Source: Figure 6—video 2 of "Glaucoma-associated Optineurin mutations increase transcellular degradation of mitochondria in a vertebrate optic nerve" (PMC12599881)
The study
The authors live-image the optic nerve of anaesthetised Xenopus laevis tadpoles (about stage 48) to ask how disease-linked variants of the mitophagy receptor Optineurin (OPTN) affect mitochondria and mitophagy proteins in retinal ganglion cell axons.

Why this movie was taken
It follows one small region of an optic nerve in which only a few axons are labelled, after transplanting a few transgenic eye cells into a host. Those axons carry doxycycline-induced human OPTN with the glaucoma-associated M98K mutation, tagged with mCherry (red), and EGFP-LC3b (green), an autophagosome protein that also fills the axon and outlines it; overlap looks yellow. Single merged panel, spinning-disc confocal, repeated z-scans, cropped and registered. The file's listed caption describes other markers (lyn-GFP/Tom20-mCherry); the printed labels and main text match a neighbouring caption, so the M98K identity and its stated 8 min length are likely but not certain. No clock is printed; the frame interval is unsure (methods give 30 s or 2 min). Scale bar 1 µm.

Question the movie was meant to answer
Do the shape, position and OPTN and LC3b signals of a local structure at a labelled axon change over minutes, and if so how?

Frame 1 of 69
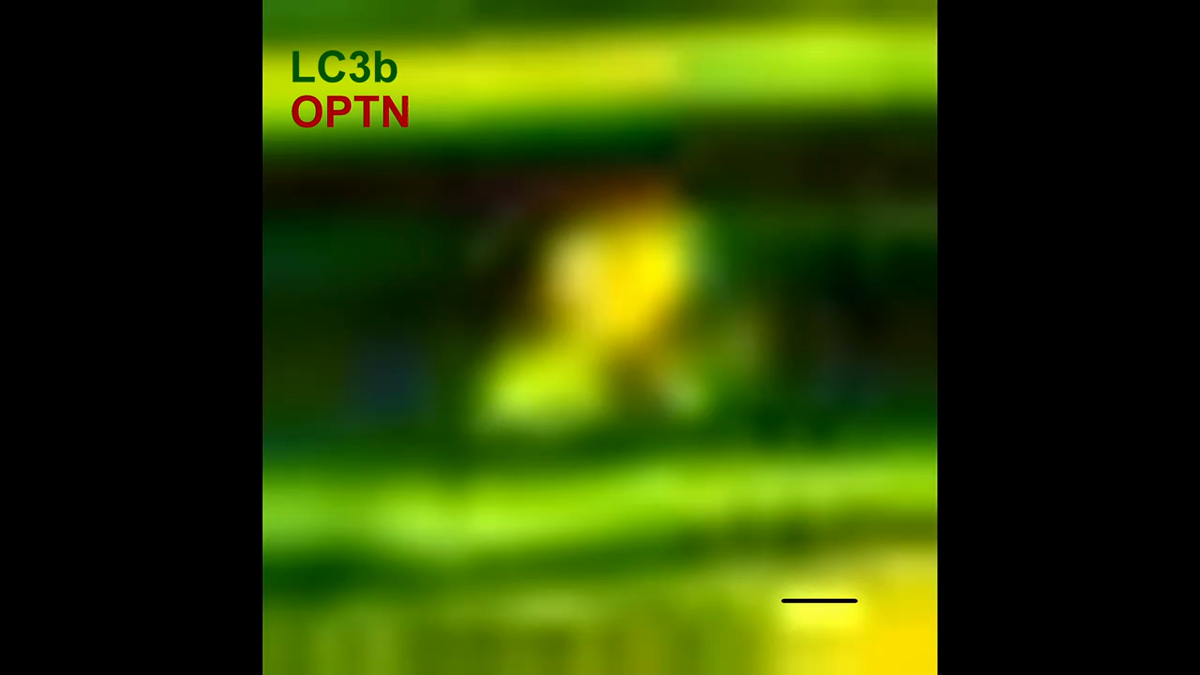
Retinal ganglion cell axons run side by side through the optic nerve, relying on motor transport and local turnover to keep their mitochondria healthy far from the cell body. In mitophagy as known from other work, OPTN binds ubiquitinated proteins on damaged mitochondria and LC3-family proteins on autophagosome membrane (PMC11574277). In the mouse optic nerve head, axons also extrude mitochondria that astrocytes engulf and degrade (PMC10569075). This movie probably carries the glaucoma-linked M98K OPTN, and asks whether material rich in these proteins stays put, moves or changes its connection to an axon over minutes.

At the start, three axon profiles run roughly parallel, outlined by LC3b filling their cytoplasm: a far axon on one side, a slender near axon on the other, and beyond that a thicker profile with a stretch especially rich in OPTN. Between the far and near axons lies a lobed body about 3 µm across. Its main lobe concentrates both proteins; a second lobe, close to the near axon, is relatively richer in LC3b, with a small faint spot beside it. Because the host cells are unlabelled, this material most likely came from a labelled axon. It could be an outpocketing, a shed fragment, or a swelling of another axon crossing the focal volume. Weak LC3b haze fills the narrow gap to the near axon, so continuity is unresolved, and without a mitochondrial marker its cargo is unknown.

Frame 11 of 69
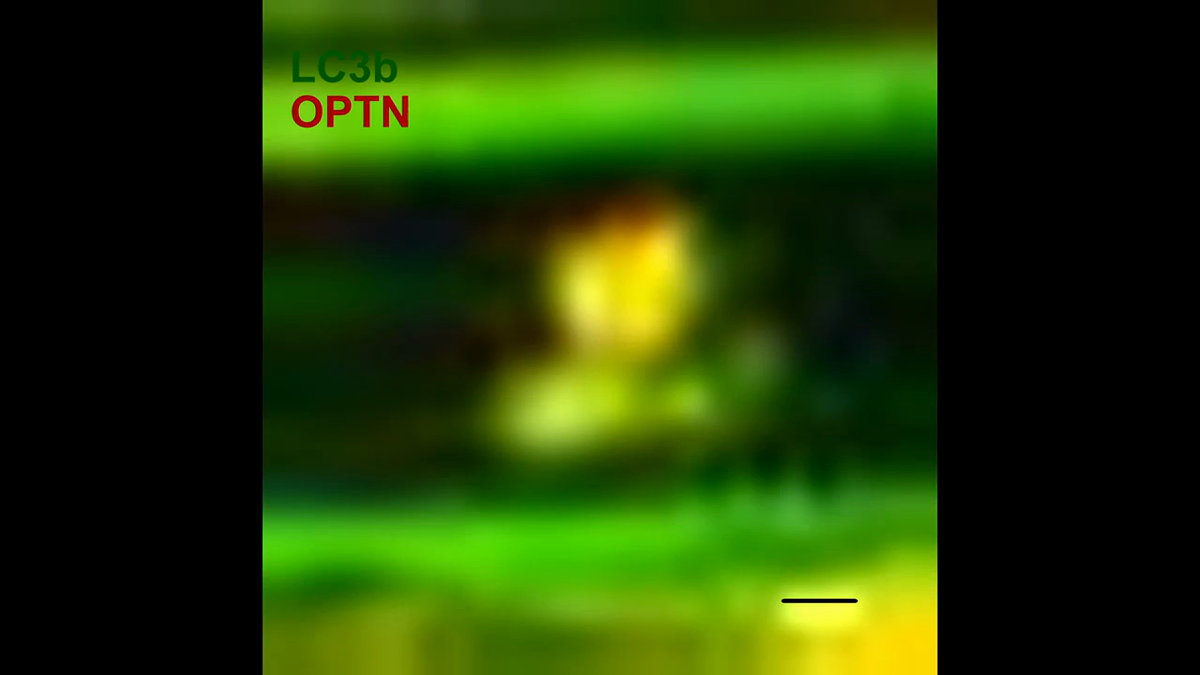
The lobed body holds its OPTN and LC3b load over this interval, which argues against cargo in fast axonal transport and fits a stalled or shed mass. The change comes in two steps, with an unchanging stretch between frames 2 and 10. The main lobe remains rich in both proteins, with an OPTN-dominated cap on the side facing the far axon. The second lobe ends about 0.25 µm closer to the thicker axon, but the near axon shifts the same way by slightly more, so this is mostly tissue movement. The small spot joins it more clearly through a short arm. A dimmer gap still separates the body from the near axon, so no new connection is evident.

The far and near axons lose OPTN while keeping most of their LC3b. The far axon loses over half of its OPTN in the first step and little after that; the near axon loses about a quarter, then a little more. The thicker axon's main length keeps its OPTN, and its OPTN-rich stretch dims only briefly. Bleaching would not spare that axon, and a plain focus shift should dim LC3b too. OPTN could have moved along the thinner axons, or the two channels may sample slightly different depths. The body's retained OPTN could be a slowly exchanging pool, though this does not show mitophagy.

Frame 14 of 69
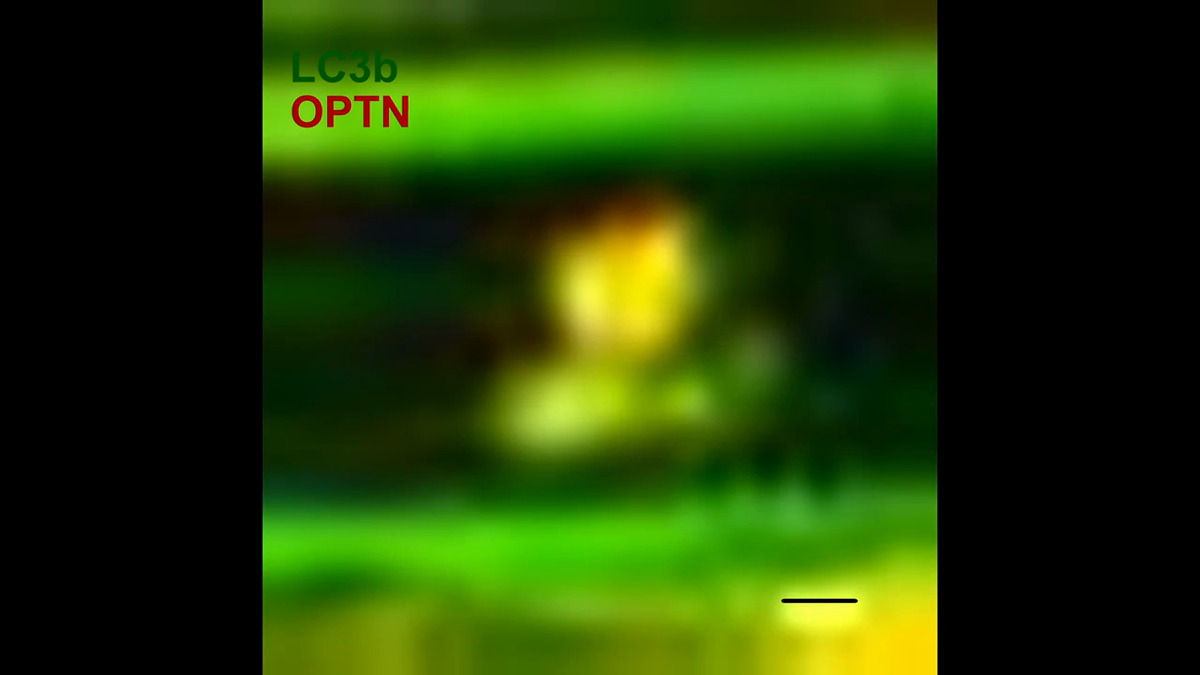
The axons and the lobed body between them show no resolvable change over this interval. The main lobe keeps its OPTN-dominated cap, the LC3b-richer lobe and its link to the small spot keep their outlines, and the dimmer gap to the near axon stays open. No axon's OPTN-to-LC3b balance drifts further.

This adds little evidence that the body is biologically stable. Even the faint background signal is nearly identical, so these frames almost certainly repeat a single z-scan. The previous state also lasted nine frames before changing in one step, so each scan appears to be held for about ten movie frames. If the recording spans the stated 8 min, its 69 frames would hold about eight scans, roughly one per minute. The stillness therefore cannot be used to rule out transport, protein exchange or slow remodelling. It also means the loss of OPTN in the thinner axons and the shift of the second lobe are differences between three scans, so their speed remains uncertain.

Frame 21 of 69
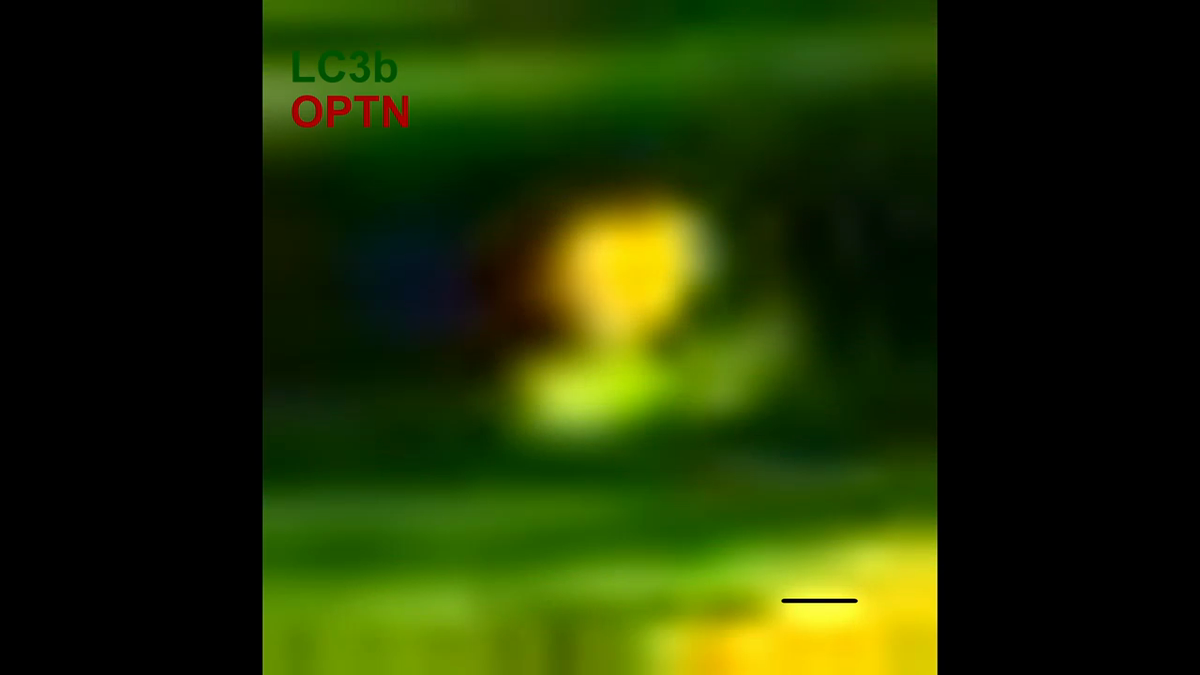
The lobed body keeps its OPTN and LC3b while the far and near axons each lose more than half of their LC3b in one step, and a third to a half of their OPTN with it. The thicker axon beyond the near one loses neither, so general bleaching is a poor explanation. Two separate axons losing both proteins together suggests that the nerve shifted in depth and that these thinner profiles left the focal volume. A true loss of cytoplasmic LC3b from the near axon, which adjoins the body, cannot be excluded. The body may lie at a different depth from the thinner axons, which weakens the idea that its retained OPTN marks a slowly exchanging pool.

The main lobe keeps about the same size but becomes slightly more OPTN-weighted. Its OPTN fringe moves from the side facing the far axon to a flank along the nerve, with an LC3b-biased edge opposite. That paired offset, under 0.2 µm, could come from movement between channel exposures, so the cap may not be a stable OPTN domain. The second lobe sits slightly closer to the main lobe, and the small spot blurs into a faint arm, through deformation, tilt or focus. No new bridge to an axon is visible, but the dim axon edges leave continuity unresolved.

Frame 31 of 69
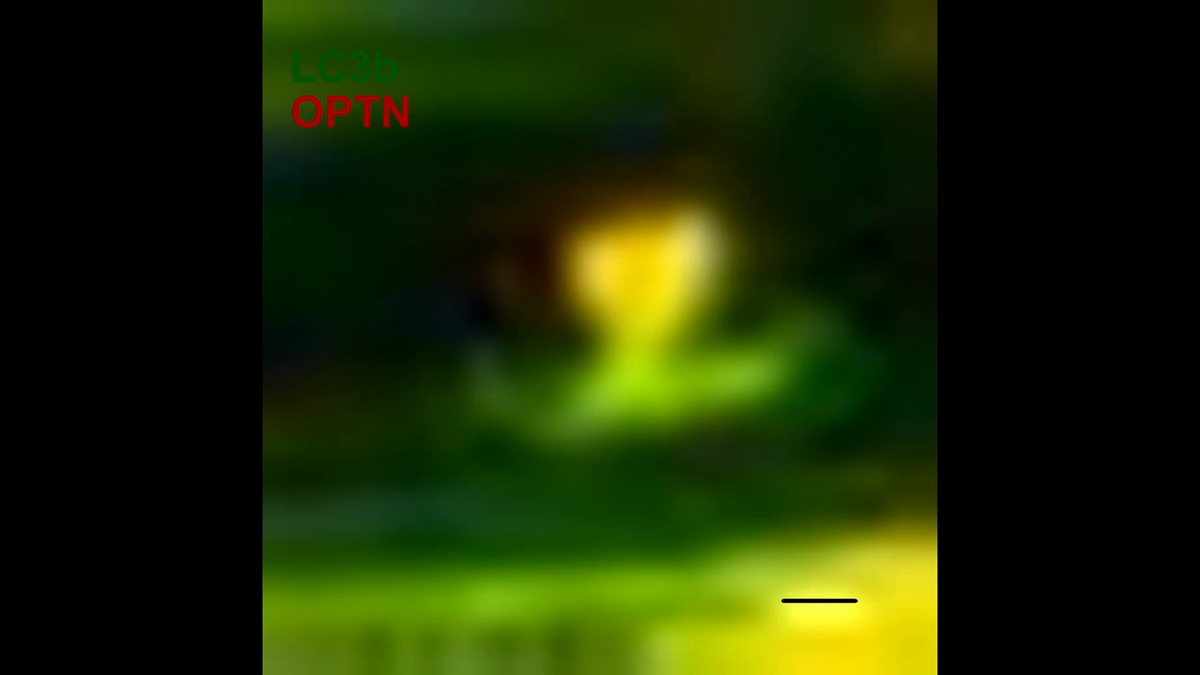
The second lobe redistributes along the nerve while the OPTN-rich main lobe stays within a few tenths of a micrometre of its place. The second lobe loses its rounded end as the faint arm beside it brightens. Together they form a curved band about 3 µm long that is LC3b-weighted but still carries much OPTN, with the main lobe tapering into it like a bulb on a stalk. The neck now carries almost as much LC3b as the bulb. Because LC3b also fills axons, this band could be a thin process carrying the bulb, which would favour an outpocketing or a swelling on a fine axon over a free fragment. Remodelling of LC3b-bearing material, or a tilt that brings a pre-existing process into focus, would look similar.

The near axon, which adjoins the band, loses nearly half of its remaining LC3b, and the far axon a little more than half. The thicker axon changes little and keeps its OPTN-rich stretch. The thinner axons are therefore fading over two successive scans while the bulb is not, through continued tilt or depth shift, or real loss of their LC3b. No clear bridge joins the band to any axon, and the single-step change hides its true speed.

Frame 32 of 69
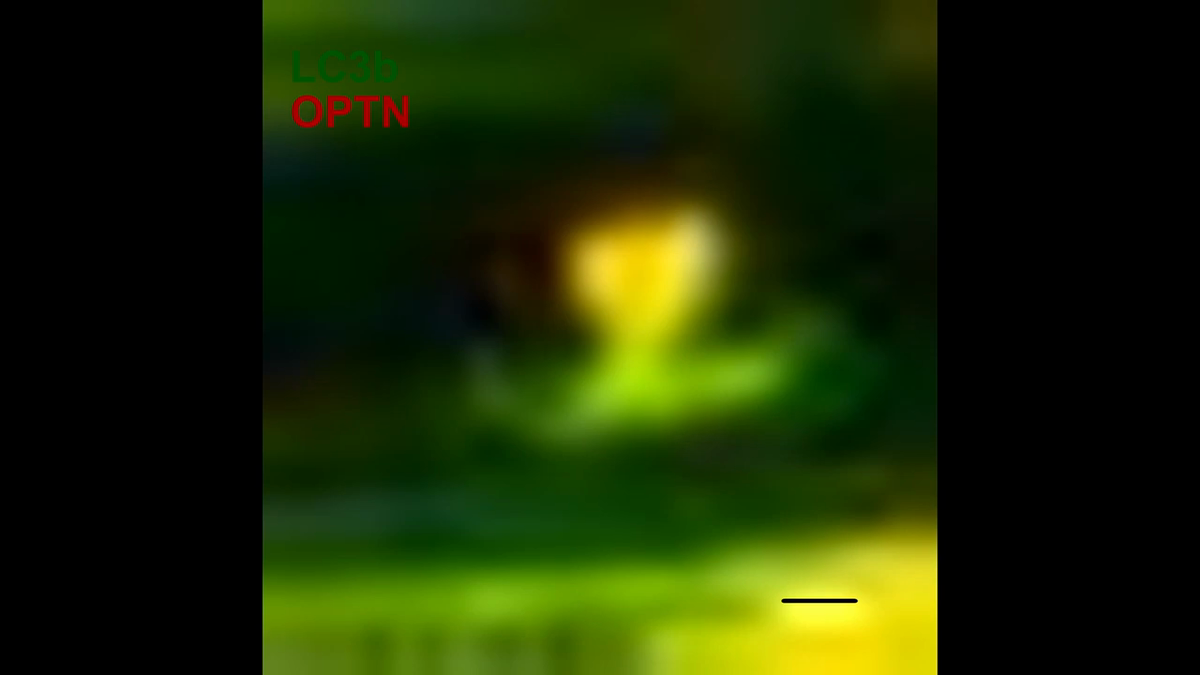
The OPTN-rich bulb, its tapering neck and the LC3b-rich band beneath it do not visibly change over this single-frame step, and neither flanking axon changes its OPTN or LC3b signal. Since even the faint background around the bulb is the same, this frame most likely repeats the previous z-scan. It therefore does not independently show that the bulb-and-stalk arrangement is stable in the living nerve.

The open question is still whether the band is a thin axonal process carrying the bulb or LC3b-bearing material that only lies next to it. A later scan could help separate these: a real stalk should stay joined to the bulb as the two move or tilt together, whereas a chance overlap in depth could come apart.

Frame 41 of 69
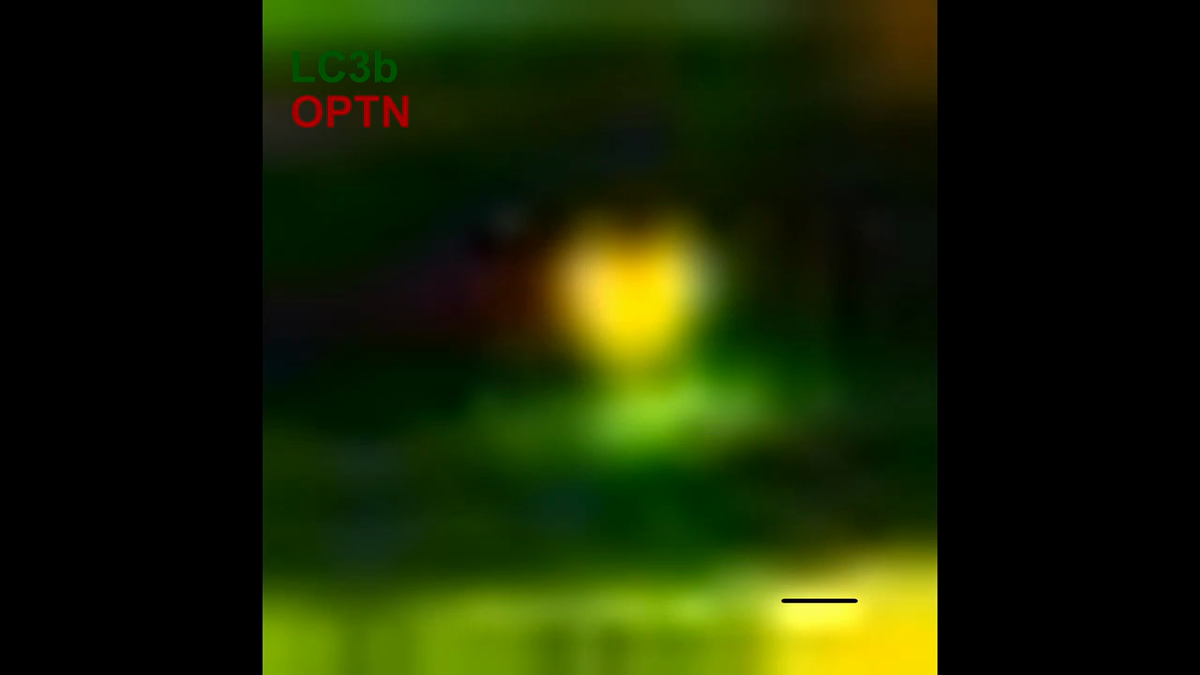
The link between the OPTN-rich bulb and the LC3b-weighted band weakens only partly, and the two remain joined. The bulb keeps both proteins, while the neck loses roughly a fifth to a quarter of its LC3b and OPTN. The band becomes shorter and dimmer at its ends and loses its curved extension along the nerve, while its centre keeps most of its LC3b and loses more of its OPTN. Bleaching alone would not spare the bulb, so the neck may be thinning or material redistributing, or the band may be tilting out of focus.

Bulb and band both shift toward the thicker axon, the bulb by about 0.3 µm and the band by slightly more. That axon's edge shifts the same way by a similar amount, so much of this is probably tissue movement. Moving together while joined fits a real stalk, but two objects carried by the same tissue would do likewise. The OPTN-biased fringe stays on the same flank opposite an LC3b-biased edge, again compatible with movement between channel exposures. The near axon is now hard to tell from background, and the far axon is almost gone, while the thicker axon stays bright with a shorter OPTN-rich stretch. No new bridge reaches any axon.

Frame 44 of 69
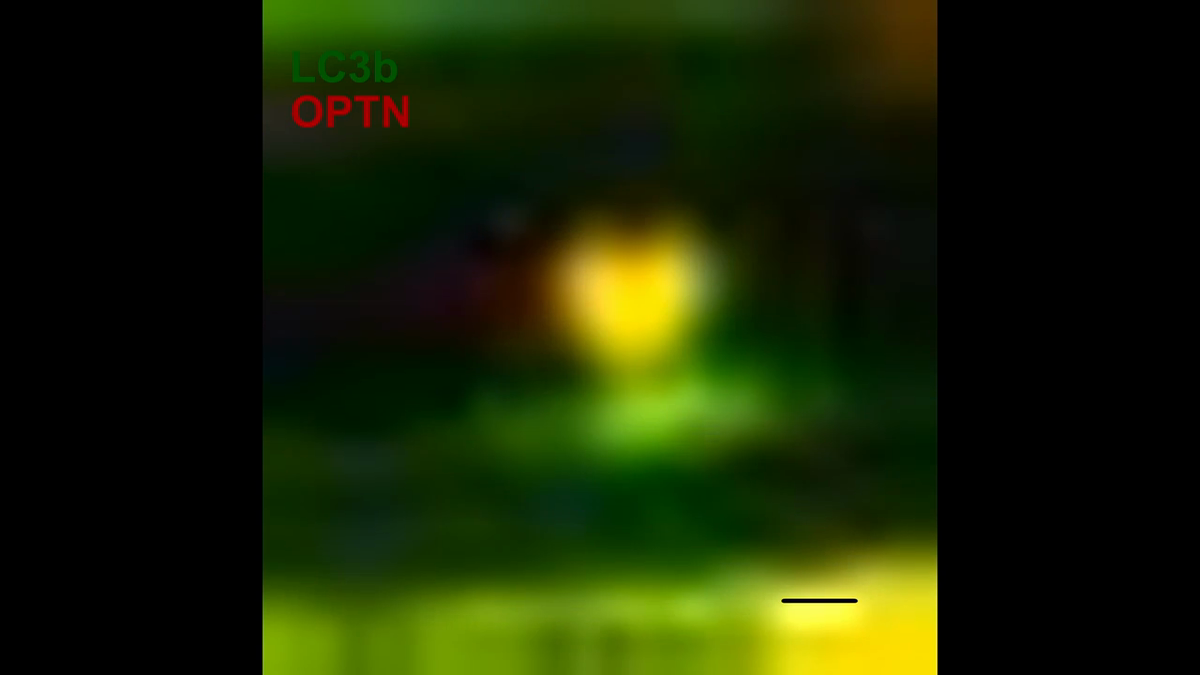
The OPTN- and LC3b-rich bulb, the partly weakened neck beneath it and the shortened LC3b-weighted band do not visibly change over these three frames, and the thicker axon keeps the same OPTN and LC3b signals while the two thinner ones stay faint. The OPTN-biased fringe along the bulb's flank also stays fixed, as does the faint background around it, so these frames most likely repeat the scan already described.

They therefore add no independent evidence that the neck is a lasting connection or that the bulb's protein load is stable in the living nerve. The partial weakening of the neck still rests on what is probably a single scan, and neck thinning, redistribution of LC3b-bearing material and tilt out of focus all remain possible. A later scan in which the neck recovers its LC3b signal would point toward tilt or focus, although material could also flow back; a clean gap with bulb and band both still sharp would favour separation.

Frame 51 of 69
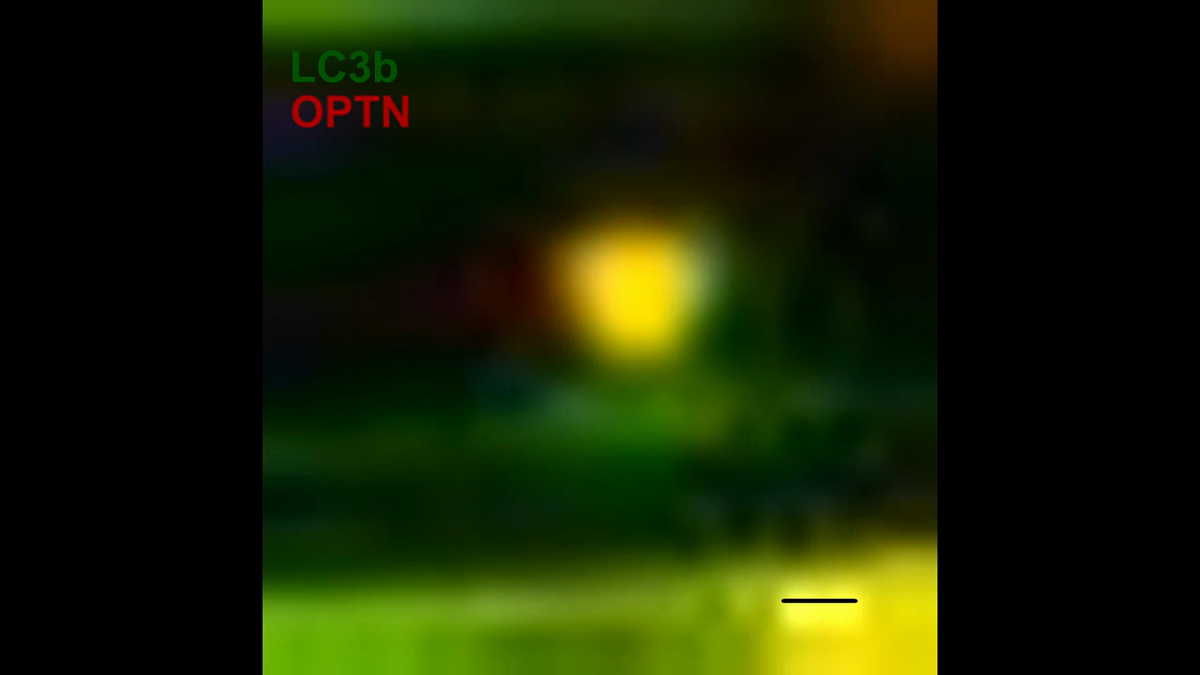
The bulb loses much of its visible link to the band but keeps its own OPTN and LC3b. The neck loses about two fifths of its LC3b and more than half of its OPTN, and the bulb's lower end rounds off above a broad, dim LC3b bridge. The band keeps only about half of its LC3b and less of its OPTN, so what is left beneath the bulb is mostly LC3b. The thicker axon and the bulb still carry strong signal, so general bleaching or a large focus shift is a poor explanation. Material may have drained from or moved along the band, or a thin process may have tilted out of the focal volume. Because the band faded along with the neck and LC3b still spans them, detachment of the bulb is possible but not shown.

The bulb stays almost in place, so its OPTN-rich content does not follow the band's loss. Nor does it measurably gain OPTN, though its brightest part is clipped and a small gain could be hidden. The thicker axon becomes more LC3b-weighted along much of its length, because LC3b rises while OPTN holds, and it keeps its OPTN-rich stretch; no new bridge reaches it. All of this appears in one step, so the weakening now spans two successive scans, but its true speed remains unknown.

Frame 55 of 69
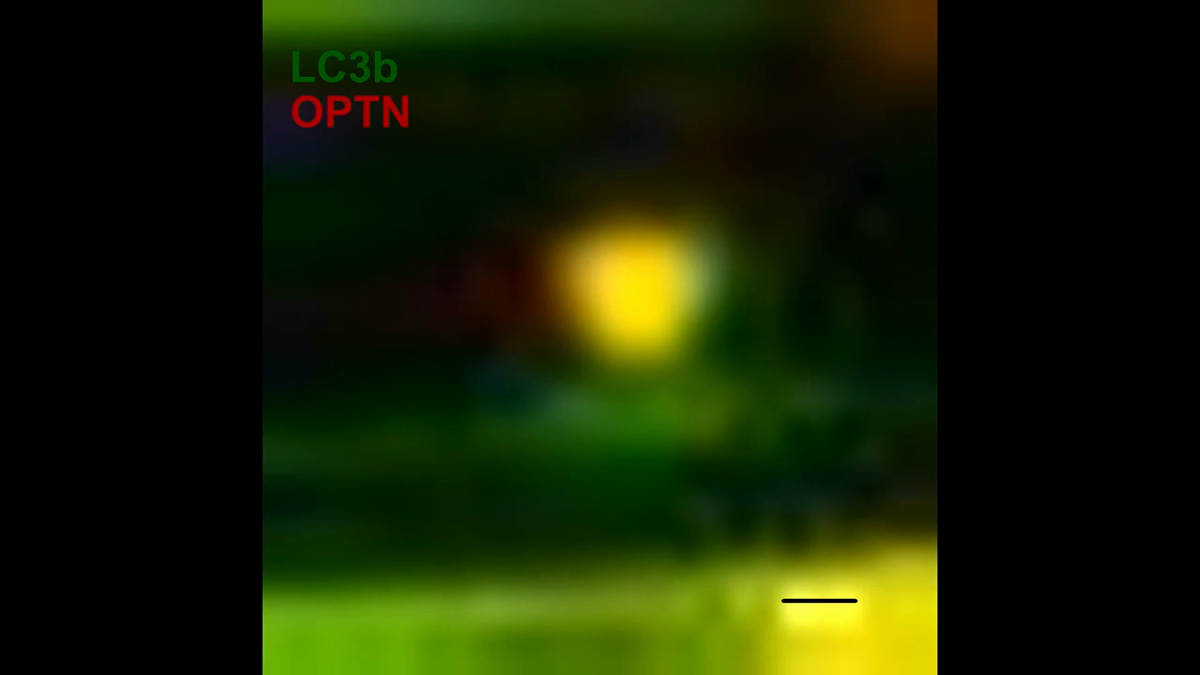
The bulb keeps its OPTN and LC3b, and neither it, the faint LC3b bridge and band beneath it nor the flanking axons visibly change over these four frames. The OPTN-biased fringe and the LC3b-biased edge on the opposite flank are also unchanged, as is the faint background, so these frames most likely repeat the scan already described. They do not independently show that the bulb has become disconnected or kept its protein load in the living nerve.

The weakening of the neck therefore still rests on that one scan and the smaller loss before it. Separation would be better supported by a clean gap between a sharp bulb and a sharp band, but here the band is itself diffuse and LC3b still fills the space under the bulb. Drainage of LC3b-bearing material, thinning of a process, tilt out of the focal volume and detachment all remain possible.

